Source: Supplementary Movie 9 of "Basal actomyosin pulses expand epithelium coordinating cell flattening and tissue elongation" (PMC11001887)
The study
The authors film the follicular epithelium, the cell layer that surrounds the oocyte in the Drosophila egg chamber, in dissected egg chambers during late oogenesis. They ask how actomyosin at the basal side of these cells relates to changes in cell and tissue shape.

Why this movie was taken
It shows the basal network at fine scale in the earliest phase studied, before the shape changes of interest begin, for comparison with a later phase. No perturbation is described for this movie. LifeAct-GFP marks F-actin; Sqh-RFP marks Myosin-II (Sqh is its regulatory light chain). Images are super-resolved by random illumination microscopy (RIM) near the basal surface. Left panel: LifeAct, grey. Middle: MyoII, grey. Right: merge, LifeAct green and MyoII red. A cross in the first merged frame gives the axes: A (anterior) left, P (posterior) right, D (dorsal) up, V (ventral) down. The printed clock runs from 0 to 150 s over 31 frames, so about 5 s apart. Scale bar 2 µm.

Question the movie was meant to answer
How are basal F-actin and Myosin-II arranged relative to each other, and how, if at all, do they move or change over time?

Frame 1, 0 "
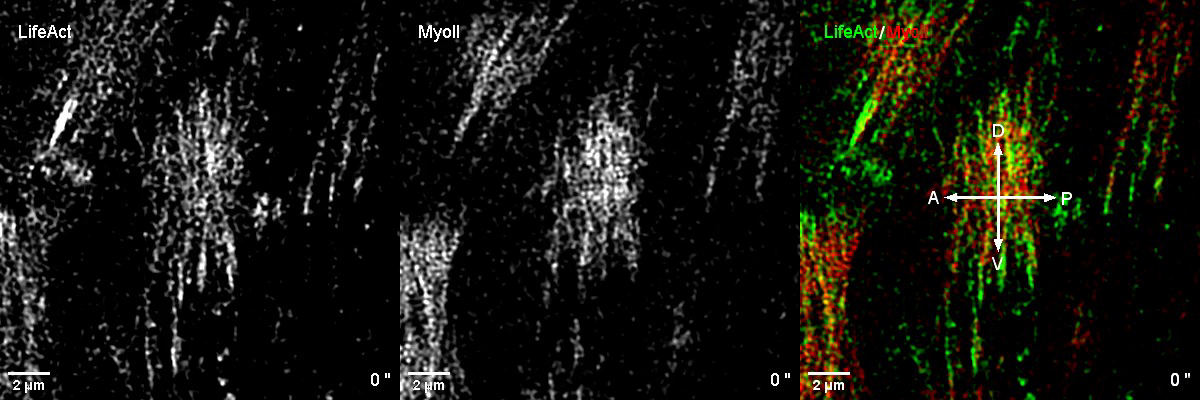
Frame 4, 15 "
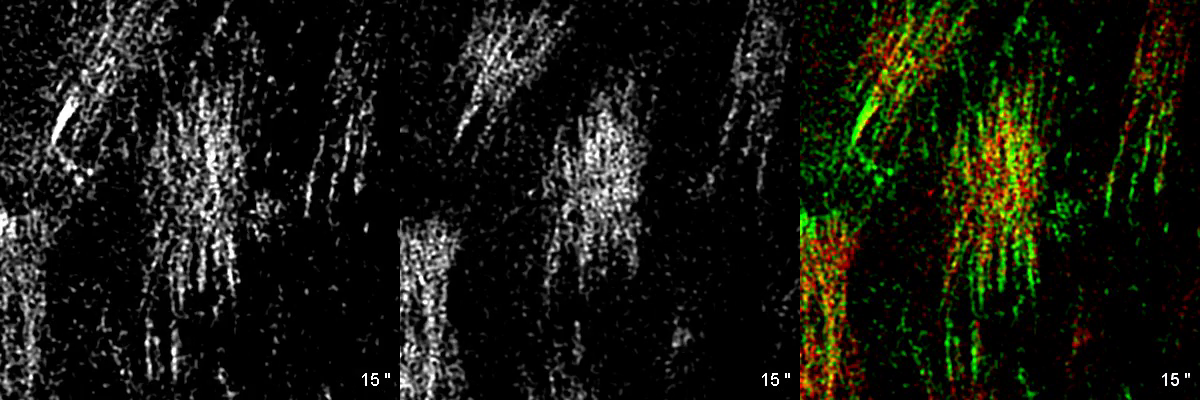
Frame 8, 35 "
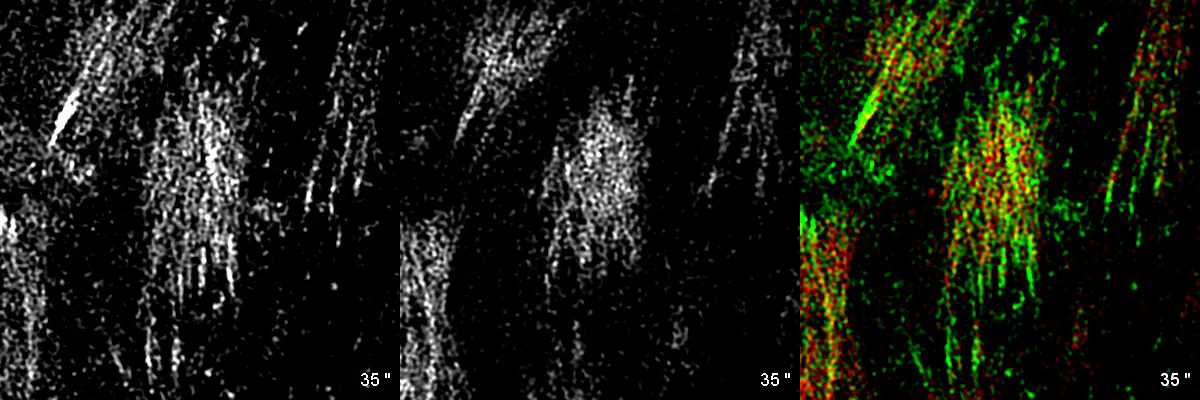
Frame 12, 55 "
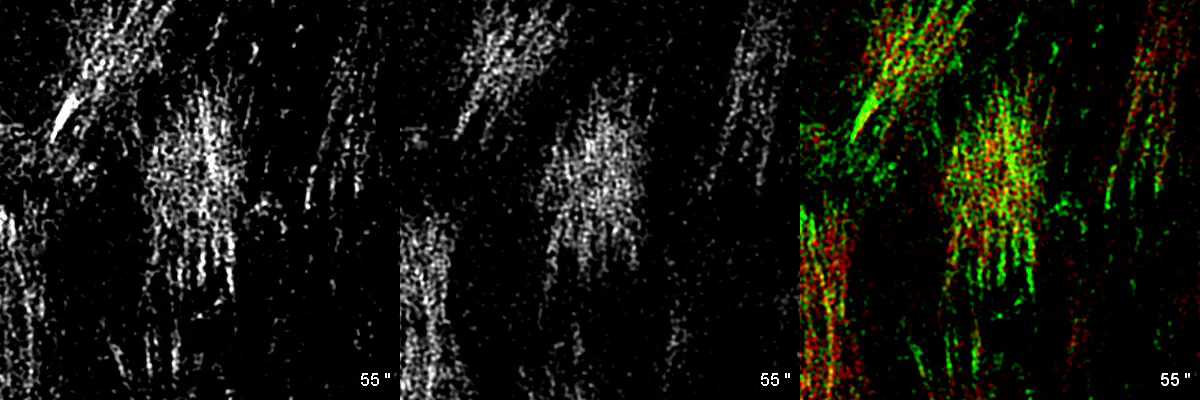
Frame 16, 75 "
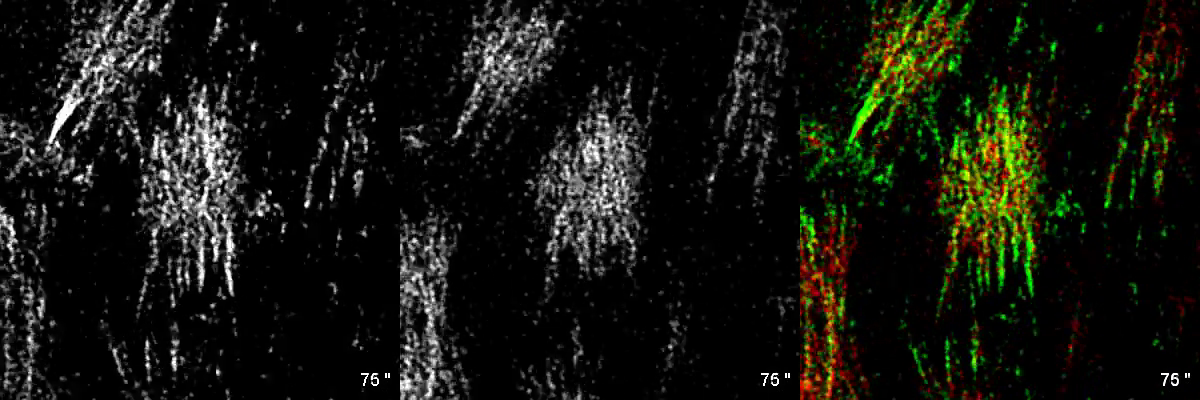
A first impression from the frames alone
LifeAct is lost while Myosin-II stays in fibre-like tracks. LifeAct dims progressively and the merge becomes Sqh-dominated, yet Sqh remains aligned and looks more like continuous parallel streaks around 115-135 s than the denser puncta of the start. Nearby bundles do not lose LifeAct this way, so uniform bleaching is not enough. Inference: motor filaments may stay stacked or held on a reduced actin scaffold, or LifeAct access may fall. Different focal heights or channel offsets could also cause it, and the cell is cut by the field edge.

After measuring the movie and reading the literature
Basal actin dims more than myosin in one cell
In one of four fly egg-chamber cells measured, cut off by the picture's edge, the actin label dims more than the myosin label over 150 seconds, but myosin fades too, the size of the difference depends on an unknown brightness offset, and nothing shows myosin surviving without actin.

Limits first: this is 1 of 4 cells in one movie, cut by the frame edge, with no recovery, z-stack, raw intensities or second actin reporter.

Follicle cells carry parallel actin-myosin fibres on their basal face that strengthen and weaken in pulses. The first reader saw one cell losing LifeAct while Sqh, the myosin label, stayed and became more fibre-like.

Half of that holds. LifeAct in this cell falls to 41% while three neighbours stay within about a fifth. The myosin-to-actin ratio rises 1.32-fold (1.14-1.56), against 0.76, 0.63 and 1.02 elsewhere, and in all eight boxes tried inside the cell. Uniform bleaching alone cannot do that.

The rest does not hold. Myosin falls too, to 55%. Its alignment is flat in five-frame averages, its continuity along the fibres is slightly lower late on, and the same tracks are there from the start when each period is scaled to itself. Video compression blocks begin at frame 16. Nor is myosin left on empty tracks: on the brightest actin both labels fall alike, to 0.52 and 0.55.

How real is the imbalance? At matched brightness actin still falls more, except in the brightest pixels, where it falls less. Yet an assumed hidden offset of 10 to 20 grey levels in LifeAct alone removes the ratio rise, and background was subtracted in processing. The difference from the neighbours is safer than its size. Sharpness shows no focus loss special to this cell, but that test could miss a small shift.

The likeliest cause, about even odds, is the falling half of an ordinary pulse, exaggerated by clipping. Both labels are known to pulse together in these cells at earlier stages, actin leading in about 54% of cases. I looked for such a lead here and did not find one: the order of half-fall times reverses with the choice of reference cells.

The pattern is not general. In the central cell's ventral strip myosin falls more than actin; of 15 falling tiles outside this cell, 6 go that way. In the spreading-phase movie 0 of 5 regions repeat it, and the dimming edge cell does the opposite.

The source describes pre-wave pulses as consistent, citing this movie, and draws flow only in the central cell. It does not report this cell's fall. What is left as new is a small imbalance in one cell, cause untested. Whole cells over two pulses, in raw z-stacks with Utrophin-GFP, would test it.

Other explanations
(1) Offset, reconstruction or display nonlinearity as the main cause of the unequal fall, about 25%. For: quantiles fit slope 0.89 with offset -45, and near-black pixels rise 32% to 56%; a hidden LifeAct offset of 10-20 levels removes the rise; background was subtracted and RIM images are regularised. Against: at matched brightness LifeAct still falls more, except in the brightest bin, and the offset does not explain why neighbours keep LifeAct.
(2) Local focus change or unequal channel height, about 15%. For: the loss is graded along the cell (LifeAct 0.31 mid-cell, 0.75 at y 375-400). Against: fine-to-coarse sharpness falls in LifeAct 1.13 to 1.00, but mainly at the frame-16 codec change and as much in the upper-left cell (1.00 to 0.87); a 1.5-px blur control gives 0.70. It cannot detect a small axial shift.
(3) Motor filaments retained after actin loss, about 5%. Against: Sqh falls 45%, tracks pre-exist, bright LifeAct persists.
(4) Altered LifeAct access, about 5%, untestable with one reporter. Uniform bleaching alone is excluded by the neighbours.

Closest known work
PMC4759631 (passages read), the nearest: same cells at S9-S10, Lifeact-GFP with Sqh-mCherry; both oscillate with similar period and amplitude, also with Utrophin-GFP and Moesin-GFP; actin accumulation leads by about 42 s in about 54% of cases (n=19), the rest simultaneous. Same: joint pulses. Differs: earlier stage, not RIM, equal amplitudes, lead stated for accumulation. Left as new: only the unequal fall between the main fibres, in 1 cell.
PMC11001887, the source (opened): consistent pre-wave pulses; separation later.
PMC5865161 (passages read): basal Myo-II accumulates and disassembles even when its loading on F-actin is blocked.
PMC5399299 and PMC7263567, passages read: basal F-actin and myosin oscillate; this divergence is not in the passages. PMC7109629 on myosin-II stacks (abstract only).

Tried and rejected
Rejected: uniform bleaching alone; lateral drift (about 1 px or less); rising myosin alignment. Withdrawn from my first version: that corrected LifeAct leads Sqh, since the order depends on the reference. Not rejected: hidden LifeAct offset, small focus shift. Came out against a general rule: Movie 10 (0 of 5 regions), the ventral strip of the central cell and 6 of 15 falling tiles outside the cell, where Sqh falls more.

